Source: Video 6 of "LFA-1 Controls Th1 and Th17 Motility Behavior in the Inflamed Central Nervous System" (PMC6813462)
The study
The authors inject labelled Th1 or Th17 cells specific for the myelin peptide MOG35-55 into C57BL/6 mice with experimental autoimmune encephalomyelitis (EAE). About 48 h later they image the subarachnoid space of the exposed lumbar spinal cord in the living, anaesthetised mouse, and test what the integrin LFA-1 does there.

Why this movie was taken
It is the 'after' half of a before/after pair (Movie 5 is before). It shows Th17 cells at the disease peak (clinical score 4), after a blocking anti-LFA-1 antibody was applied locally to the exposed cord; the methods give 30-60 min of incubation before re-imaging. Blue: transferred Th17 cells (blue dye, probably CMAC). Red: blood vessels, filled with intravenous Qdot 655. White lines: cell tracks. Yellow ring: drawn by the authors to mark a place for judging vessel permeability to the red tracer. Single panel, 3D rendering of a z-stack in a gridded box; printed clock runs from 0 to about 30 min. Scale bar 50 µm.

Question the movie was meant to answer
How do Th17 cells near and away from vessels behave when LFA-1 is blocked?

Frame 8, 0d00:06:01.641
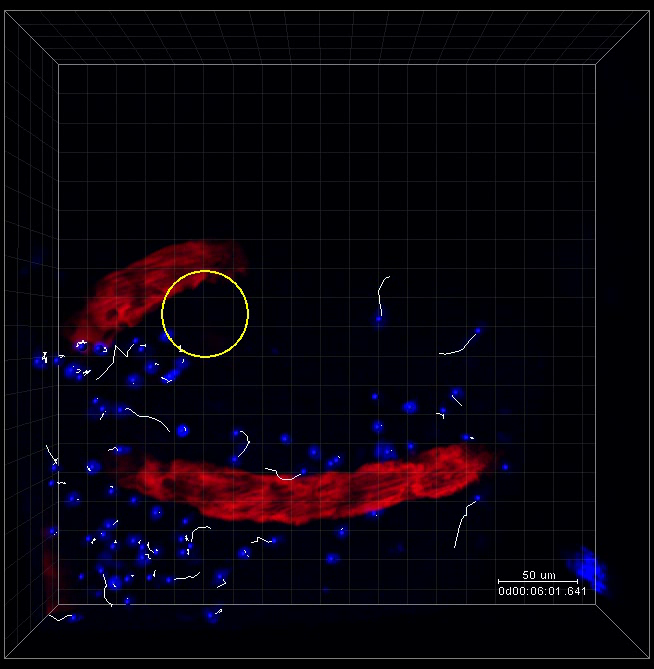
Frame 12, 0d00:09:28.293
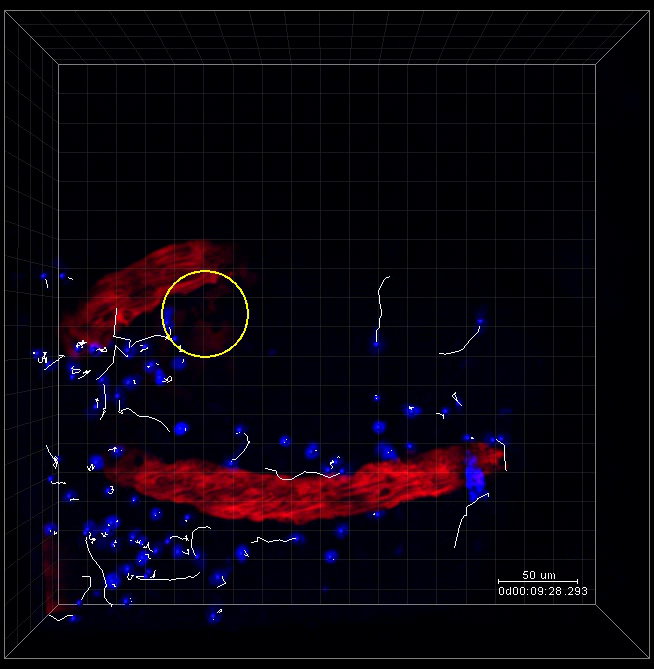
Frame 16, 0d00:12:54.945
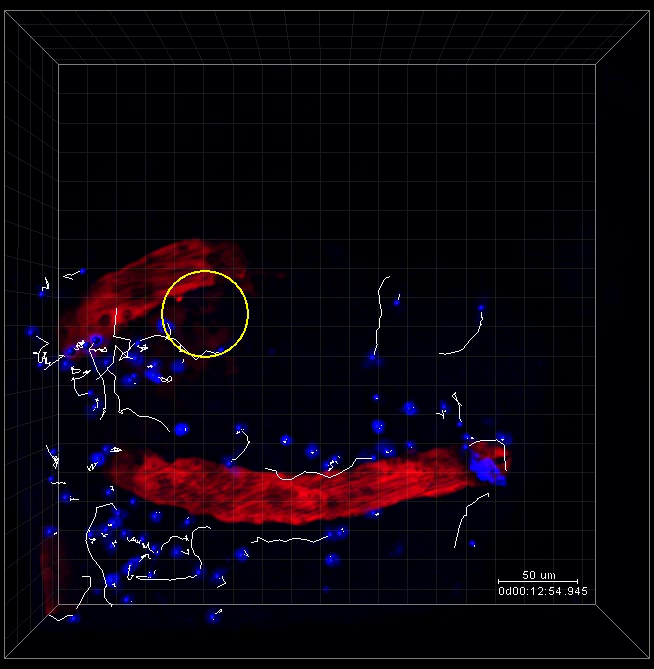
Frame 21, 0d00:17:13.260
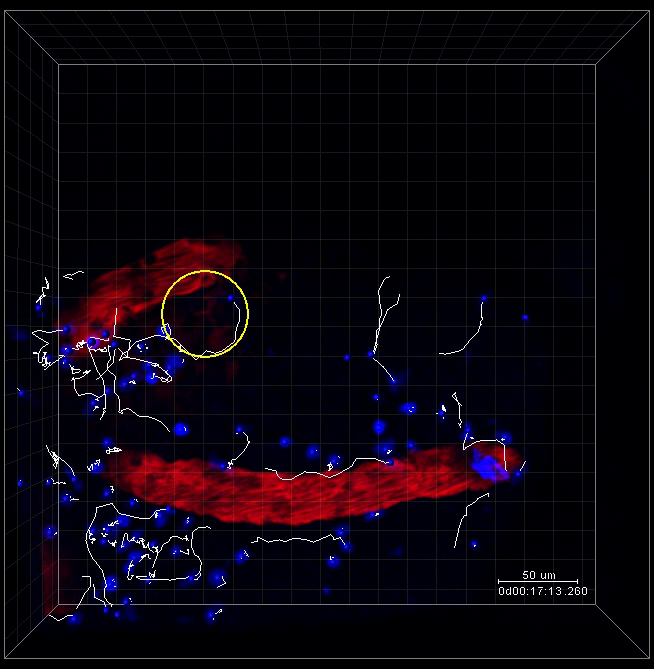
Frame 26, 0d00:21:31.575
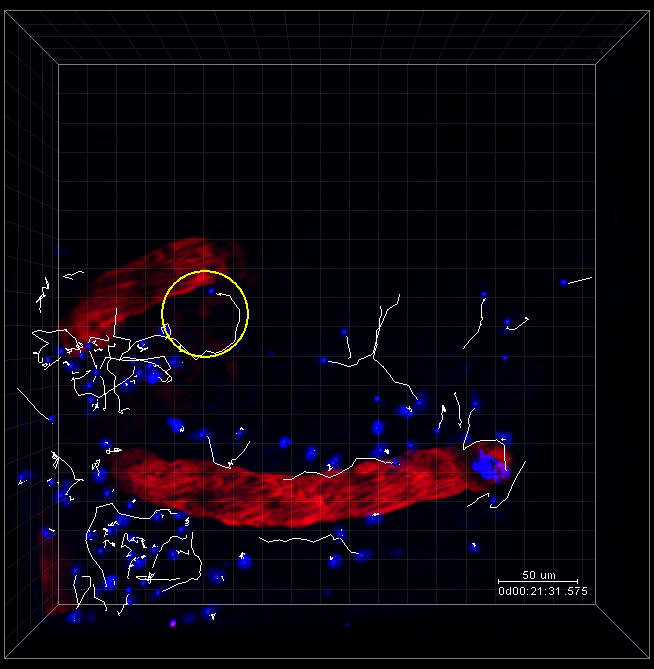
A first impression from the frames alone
Both tracer bursts coincide with a labelled Th17 cell at the same vessel wall. Frames: a labelled cell overlies the shorter vessel in frame 9, a cell is at or outside its wall in frames 10-11, and Qdot first appears in the ring in frame 11. Later, the cell that toured the ring reaches the vessel edge by frame 26 and is gone in frame 27, when Qdot in the ring surges again. Knowledge: leukocyte crossing can transiently open endothelial junctions, though endothelium usually reseals around the cell. Inference: single crossing events, outward first and perhaps inward or under the wall second, may gate brief leaks in inflamed venules even with LFA-1 antibody on the cord. With only two coincidences in a crowded area, chance is a serious alternative.

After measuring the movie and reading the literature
Two vessel leaks, one spot, no shared cell
A small vessel in the inflamed spinal cord lining leaked dye twice, apparently from about the same spot; a labelled T cell sat near that spot before the second leak but not the first, so the film does not show that T cells crossing the wall opened it.

The test that would decide this, placing each cell in depth against the lumen, cannot be run on a flat rendering, and the tests that could be run do not support the link to crossing cells.

The two releases of tracer are real. Red in the ring is near background for ten frames, jumps at frame 11, fades, and jumps again with about twice the step at frame 27. The cells do not shift at either step. The tracer then spreads between frames, which favours leaking fluid over a focus change.

In 2 of 2 bursts a thin red strand leaves the vessel near the same place, at the right-hand end of its lower edge. That is a judgement by eye, and other patches redden too, so more than one leak site is possible. The blue cell over the vessel in frame 9 sits about 65 um away. In frames 10-11 no labelled cell is detected within about 40 um of the strand origin. Its apparent exit needs about 20 um/min, several times the Th17 mean, so two cells may have been joined in one track. Faint tracer may also precede it, from frame 7.

The second coincidence is better. The cell that toured the ring lay within 11 um of the origin for six frames and vanished as tracer surged. But it waited about five minutes without a leak, and nothing shows it entering the wall; being pushed out of view fits equally well. A random onset would follow such a frame 17% of the time. Any labelled cell over this vessel is met in 30 of 36 frames, so that looser test tells nothing.

Movies 1 and 2, one untreated field, add one leak at frame 36, on top of a slow rise. A Th17 cell stood 8-10 um from its centre beforehand. So a labelled cell was near in 2 of 3 bursts, and seen crossing at the origin in 0 of 3. I saw no burst by eye in Movies 3-5. This one leak shows that LFA-1 blockade is not required.

The paper reports Qdot leakage at disease peak and marks it with the ring, but the passages and figures examined give no time course or cell link. Repeated sudden leaks from one point, the second larger, with leukocytes outside the wall, are described in cremaster venules. A review treats crossing and leakage as uncoupled, although crossing contributes to leakage after spinal injury.

I conclude that this is most likely intermittent leakage from an inflamed vessel: a known behaviour in a new setting, in one vessel. Whether a nearby Th17 cell helped set off the second burst is untested.

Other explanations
(1) Single labelled Th17 crossings open both leaks: about 3%. For: a cell overlies the vessel two frames before burst 1, and cell 2 is near the edge before burst 2. Against: cell 1 is 65-70 um from the strand origin, faint tracer may be present from frame 7, crossing is not seen in either case.
(2) A labelled Th17 cell standing beside the wall helped trigger burst 2 (and perhaps the Movie 2 burst), or was displaced by it: about 12%. For: 2 of 3 bursts had such a cell, and cell 2 vanished at onset. Against: 17% chance for burst 2, about 5 min of dwell without leak, none at burst 1. Displacement by plasma fits as well as entry.
(3) Unlabelled host leukocytes crossing at the site: about 10%, untested; dark holes in the tracer show unlabelled bodies are present.
(4) Focus or z-drift exposing old tracer: about 5%. For: short-vessel red falls at both steps (67.2->62.8; 68.9->57.3). Against: no lateral shift, stable blue counts, local gain only, spread between frames; and a larger vessel fall at frame 24 (79.2->53.2) brought no ring gain.
(5) Laser, surgical or pressure injury of the exposed cord as sole cause: about 5%; not separable here.

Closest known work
Nearest, opened: PMC5976979, two-photon imaging of fMLP-inflamed mouse cremaster venules. Leakage was local and transient, with two sudden events at the same point, the second larger, and neutrophils gathered outside that wall. Same: recurrence at about one place, larger second burst, leukocytes beside it. Left as new: the setting only (EAE meningeal vessel, Qdot, transferred Th17 cells), from one vessel.
PMC12579809 (review, opened in part): concludes leukocyte crossing and vascular leakage are uncoupled events; argues against the reader's mechanism in general, not about this tissue.
PMC10200062 (opened in part): spinal cord injury, two-photon; inducing leukocyte crossing produced junction gaps and barrier leakage. This supports the reader's mechanism as plausible; differs in injury, neutrophils/monocytes, and no single-cell match to a T-cell leak in the passages read.
PMC4737874 (abstract only): endothelial RhoA/F-actin pores prevent leakage during crossing; Rho inhibition lets neutrophils induce leaks.
PMC5387098 (abstract only): cervical cord window for T cell-vessel imaging in EAE.

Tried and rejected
Registration for drift: blue cells 0.7 px or less at both steps; single jumps up to 2.2 px on the long vessel at other frames. Control discs for the early faint signal: above control, but possible scatter. Chance estimates for onset versus cell contact: 86% and 17%, so neither is evidence of linkage. Search for the vanished cell within 25 px: none. Not done: a chance estimate for the Movie 2 cell, and measured leak traces in Movies 3-5. Cannot be done from a 2D rendering: lumen or abluminal position of either cell.

